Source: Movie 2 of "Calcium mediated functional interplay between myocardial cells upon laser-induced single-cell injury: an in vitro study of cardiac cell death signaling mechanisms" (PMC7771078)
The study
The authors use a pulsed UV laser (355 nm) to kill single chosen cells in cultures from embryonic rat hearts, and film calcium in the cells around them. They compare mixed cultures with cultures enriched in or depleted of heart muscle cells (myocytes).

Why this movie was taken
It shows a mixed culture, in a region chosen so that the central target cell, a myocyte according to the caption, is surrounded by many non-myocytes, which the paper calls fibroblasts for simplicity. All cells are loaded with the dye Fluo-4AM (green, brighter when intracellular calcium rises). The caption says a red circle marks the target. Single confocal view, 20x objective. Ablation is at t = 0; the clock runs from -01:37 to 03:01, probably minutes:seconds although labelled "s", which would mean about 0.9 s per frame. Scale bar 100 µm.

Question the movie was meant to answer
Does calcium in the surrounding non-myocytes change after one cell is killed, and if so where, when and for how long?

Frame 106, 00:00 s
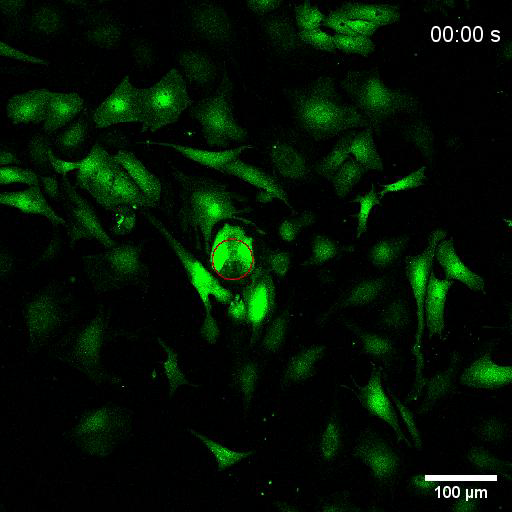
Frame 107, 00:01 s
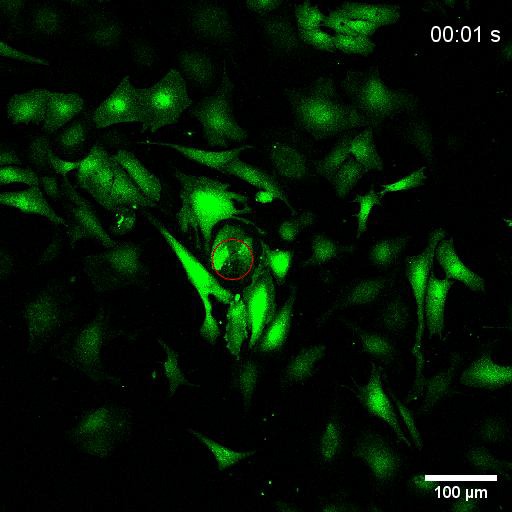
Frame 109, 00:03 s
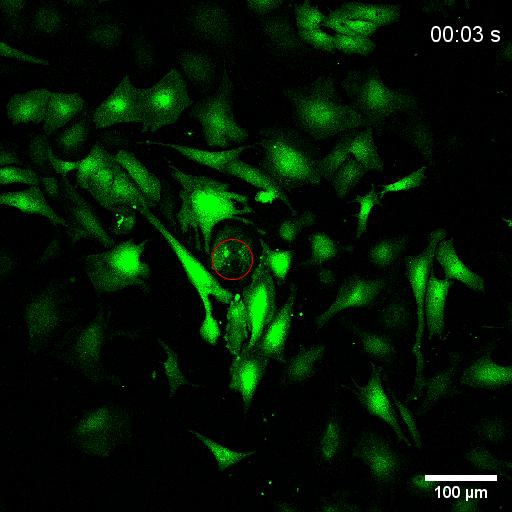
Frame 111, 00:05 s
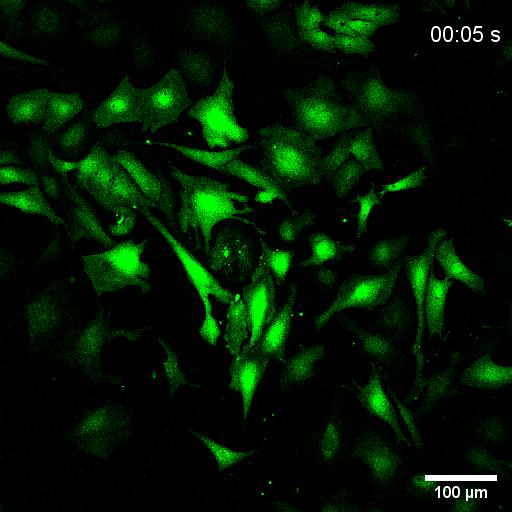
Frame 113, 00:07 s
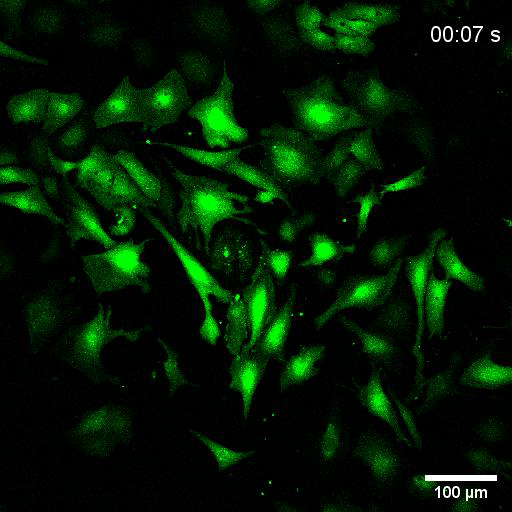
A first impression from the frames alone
Cells in compact groups mostly ignore the wound signal, although dispersed flat cells beside and beyond them respond strongly. Seen: the wave passes the upper-right group, and flat cells on either side brighten, but the group does not. The dense upper-left patch gains only about 15-25% briefly, and the top cluster shows no clear rise. The upper-right group fires strongly at 02:20, so its silence is not explained by missing dye or an inability to raise calcium. Inference: these groups may be myocytes, or cells without the relevant receptors. The culture may therefore contain separate populations of listeners and non-listeners, and cell identity may shape the wave more than distance does.

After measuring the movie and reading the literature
Brightly stained heart cells often ignore neighbour's death
After one heart cell was killed by laser in one dish, 36 of 70 measured cells showed a large calcium rise and 34 showed little or none; dye brightness beforehand separated the two sets better than crowding did, but what makes the silent cells silent was not tested.

What makes some cells silent was not tested: this field has no marker stain, uniform agonist, blocker or voltage record. What is seen is a split. On unsaturated pixels, 36 of 70 cells rise at least 1.1-fold dF/F and 34 change little, with one contaminated cell between. Two of the 36 also flashed before the injury, and four of the 34 are so distant that the signal may not reach them.

The first reader was right about the upper-right group. Its three cells stay within 5% of baseline (two within noise) while three flat neighbours rise 2.1-3.5-fold, and all three fire together at 02:20. Three of four top-cluster cells are also near flat.

Compactness is not the best description. Fewer compact cells respond at matched distance (5/19 against 18/26), but 16 of 34 silent cells lie outside the groups and 4 of 4 dim cells inside them respond. Resting brightness predicts better (AUC 0.82) than spacing (0.70) or distance (0.64); with brightness included, compactness is borderline. Movie 3 echoes this only in its brightest pixels, where headroom is limited.

The likeliest reading is two cell types or states in this field. The upper-right three are probably a myocyte islet not joined to the target, although they fire only once. For the others, myocyte identity is doubtful: the top cluster and upper-left patch do not beat, and silent cells occur in the myocyte-depleted dish. Dye loading remains a serious rival.

One detail is less ordinary. Twelve upper-left bright cells rise 7-31% with half-rise at frames 110-113.5 whatever their distance (rho 0.11), whereas 28 responders follow distance (rho 0.92, about 14 µm/s). Three responders inside the same patch come later, at frames 118-128. It is the only such episode in the film. Motion is negligible and early decay argues against glare. But the cells were chosen after the fact, the timing spreads over 3.6 frames, one lacks a clear onset, and there was no earlier synchrony, so a fast signal through coupled cells is only a possibility.

Fig. 5b of the source plots ring averages, which hide the split. The paper mentions 'unconnected cells' and little-affected distant cells, and finds Cx43 only between myocytes. Coexisting responders and non-responders are known in urothelial monolayers (PMC4387530). I judge this a new case of a known kind. Uniform ATP followed by alpha-actinin staining of the same field would decide.

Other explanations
1) Dye state rather than cell type (about 30%): heavy loading buffers calcium, or high resting calcium or damage. For: brightness is the best predictor, weakly echoed in Movie 3. Against: the bright target swings between about 90 and 227 before ablation and the 3 upper-right cells later rise about 3-fold, so these 4 cells are not blunted; the other silent cells are not cleared by this.
2) Compactness or contact suppresses the response (about 10%). For: 5/19 vs 18/26 and a borderline residual coefficient. Against: 4 of 4 dim compact cells respond and 16 of 34 silent cells are outside the groups.
3) Display ceiling (<5%). It flattens somata, but silence persists where >=2.9-fold headroom remains.
4) Distance or uneven spread (<5% for the upper-right group, which responders flank). It may explain the 4 silent cells beyond 380 µm.
5) Upper-left small rise as glare or motion (about 15%). Against: it has fallen by about frame 120 while neighbours stay lit, gaps change by under 1 grey level in frames 99-121, motion is <=0.15 px, and the upper-right group beside bright cells shows no such rise. For: gap pixels do rise (2.06 to 2.9) and sit near black level, where haze could be clipped.

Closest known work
Nearest: PMC4387530 (opened at selected passages): human urothelial monolayers, 21 ± 3% slow or absent responses to ATP, and non-responders also after wounding. Same: responders and non-responders coexist. Differs: one cell type, no brightness or compact-group comparison in the passages read.
PMC7771078 (opened; source): same movie, cell-type-specific spread and gap-junction coupling, ring averages only.
PMC7794727 (opened at selected passages): review; P2Y1, 2, 4 and 6 in neonatal rat heart, P2Y1 and P2Y6 higher in fibroblasts. It does not show myocytes deaf to ATP, and neonatal heart does carry these receptors, which counts against a simple missing-receptor account.
PMC4632504 (opened at selected passages): fibroblast-cardiomyocyte coupling by impedance; no single-cell wounding in the passages read.
PMC13750404 (abstract only): laser injury in cardiac spheroids.
Left as new: the cell-by-cell split in this cardiac field and its link to resting brightness, plus the single early upper-left rise.

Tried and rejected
Brightness-amplitude correlation in soma discs (rho -0.71): rejected because saturation sets the ceiling; redone on unsaturated pixels. Distance as main cause: weak (AUC 0.64). Target firing leaking into the left patch: pre-ablation correlation 0.14. Oscillating corner cell driving it: 0.03. Pre-ablation synchrony in the left patch: none (median r -0.008), which counts against a coupled network. Silent cells c76 and c69 have high variability (sd 9.5 and 7.4), so 'silent' means no wave response, not inactivity. Cells 4, 5, 54, 64 and 77 slightly exceed their own pre-ablation maxima, so very small responses or drift cannot be excluded. Movies 1, 4 and 5 as controls: unsuitable. Compact labels were assigned by eye, following the first reader.

